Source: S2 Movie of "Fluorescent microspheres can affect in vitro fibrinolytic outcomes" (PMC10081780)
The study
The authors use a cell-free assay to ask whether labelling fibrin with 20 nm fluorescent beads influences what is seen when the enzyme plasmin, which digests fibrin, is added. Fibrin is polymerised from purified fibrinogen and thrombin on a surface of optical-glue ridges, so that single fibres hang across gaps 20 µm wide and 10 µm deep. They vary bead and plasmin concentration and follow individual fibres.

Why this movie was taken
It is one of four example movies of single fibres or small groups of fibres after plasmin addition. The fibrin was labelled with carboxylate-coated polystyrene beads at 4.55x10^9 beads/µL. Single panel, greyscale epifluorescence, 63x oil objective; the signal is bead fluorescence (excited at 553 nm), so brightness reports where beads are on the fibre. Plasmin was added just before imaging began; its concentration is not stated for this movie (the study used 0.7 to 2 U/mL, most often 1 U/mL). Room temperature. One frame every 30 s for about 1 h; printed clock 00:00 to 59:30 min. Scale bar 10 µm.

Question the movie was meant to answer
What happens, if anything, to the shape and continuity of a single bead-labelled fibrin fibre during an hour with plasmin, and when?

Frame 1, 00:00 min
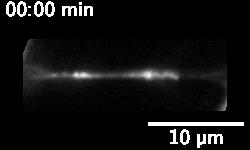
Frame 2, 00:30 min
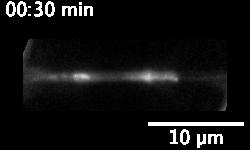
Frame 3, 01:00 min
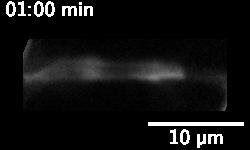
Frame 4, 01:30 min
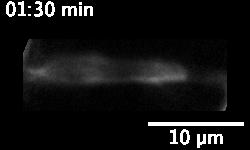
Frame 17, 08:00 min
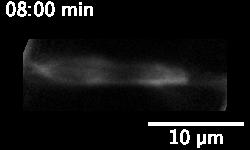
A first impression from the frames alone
Tension is lost in a nearly single step, followed by about 12 minutes with little change. Seen: the fibre is near straight at 00:30 and strongly blurred and axially shifted at 01:00. It is close to its plateau by 01:30 and changes little until about 14:00. Inference: gradual accumulation of scattered cuts would be expected to loosen the fibre progressively, unless tension itself drives the cuts and the process stops once the tension is gone. A step also fits sudden yielding of a few load-bearing bundles, slip at the far attachment, or a push from plasmin addition. The step and plateau together make a useful test of strain-gated lysis against a mechanical artefact.

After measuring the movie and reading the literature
One fibrin fibre slackens within two minutes
One bead-coated clot fibre goes slack mostly within one 30-second interval and then looks almost still for 13 minutes, but the sharpest early change in all four example movies falls in that same interval and the fibre keeps changing slowly afterwards, so the movie does not show that loss of tension stops digestion.

The cause of this event cannot be tested here: there is no buffer-only or inhibited-plasmin movie, the left anchor lies outside the crop, frames are 30 s apart and length in depth is unknown. What follows concerns one fibre.

Fibrin fibres form under tension. When plasmin acts on a fibre strung between ridges, it may be cut, or it may lengthen and hang slack. The first reader saw this fibre slacken in almost one step and then stay still, and saw in this a test of whether tension drives digestion.

The description holds. Between 00:30 and 01:00 the image changes more than at any other time in the hour. The first bead cluster shifts 1.25 µm to the right in all and the end of the bright part 0.8 µm, about two thirds of it in that interval and 83-91% by 01:30. The left part gains length while the bright part shortens by 4% in projection, more than blur alone produces in a control. A local yield near the left attachment would do this, as would slip there. From 02:00 to 15:00 the picture hardly changes.

Three results limit the larger reading. First, in 3 of 3 companion movies the same frame holds the largest of the first eight changes, with movement at an attachment or fork, though later events exceed it overall. The trigger is thus tied to the procedure: plasmin arriving, or liquid pushed in with it. The paper's cleavage times and ridge sites at this bead dose fit fast enzyme action but do not exclude flow. Second, the quiet period is spent out of focus, and slow change goes on: the bright part's projected length recovers from 0.96 to 0.99 of the original, and the visible bow grows from 1.4 to 19 px between frames 20 and 120. Slack fibre turning in space may explain both; further lengthening may too. The fading of the 4% shortening also counts against simple elastic recoil. Third, lasting slack without cleavage is seen in 1 of 4 movies, so nothing can be said of elongating fibres in general.

The source paper shows this movie as its elongation example, counts elongation in the final frame and gives no time course. The strain-threshold idea, with added-plasmin and 24-hour tests, dates from 2015. What is left as new is timing and one-sidedness in a single fibre. Second-by-second imaging in depth, with a buffer-only addition, would decide between enzyme and push.

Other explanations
1. Push or wash from adding an equal volume of plasmin, as sole trigger (about 30%). For: the same frame in 4 of 4 movies; in S1 the main span bends and is straight again at a new position without being visibly cut. Against: imaging began after addition, so the step comes 30-60 s later, though the true delay is unstated; slack persists.
2. Strain-gated lysis as the reason for the plateau (about 15%). For: Bucay et al. found elongated fibres did not change on more plasmin or over 24 h. Against here: any one-off yield gives the same step; slow changes continue in bow and stretch, though rotation could produce both.
3. Gradual scattered cutting alone (about 10%). For: small change at frame 2, slow drift afterwards. Against: two thirds of the shift in one interval, uneven along the fibre.
4. Focus or stage change alone (about 5%). Against: unequal axial shifts, a spot near the left ridge staying sharper than cluster 1 (FWHM about 15 against 28 px).
5. Cleavage of a connected fibre outside the crop (about 15%). Not testable.
1, 2 and 5 can hold together with the main reading, so the figures do not sum to 100.

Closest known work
Nearest: PMC4340865 (Bucay 2015, opened). Same: bead-labelled fibres between ridges lengthen and go slack with plasmin, then resist further lysis; proposes a strain threshold for lysis. Differs: in the passages read, no sub-minute course and no localisation along the fibre; its movies were not opened. Left as new: timing and one-sidedness in one fibre.
PMC10081780 (source, opened): reports elongation, attributes it to incomplete bead sheathing, no kinetics.
PMC5467299 (review, passages opened): repeats loss of inherent tension and reduced lysis.
PMC11703044 (model, passages opened): tension helps snap a partly digested fibre; not about slack.
Rimi and Helms (ref 15): known only through the source text; search did not find it.

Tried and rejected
Centroid contour length rejected: it gave 10.5% excess on the straight first frame; column Gaussian fits give 0.02% there. "Elastic recoil" was narrowed to "projected shortening", since it fades to 1% late. "Largest change in all movies" was narrowed to "largest of the first 8 transitions". Stage drift and pure refocus rejected as sole causes, with weak ridge evidence. Depth was not estimated from blur, because the optics are not calibrated.

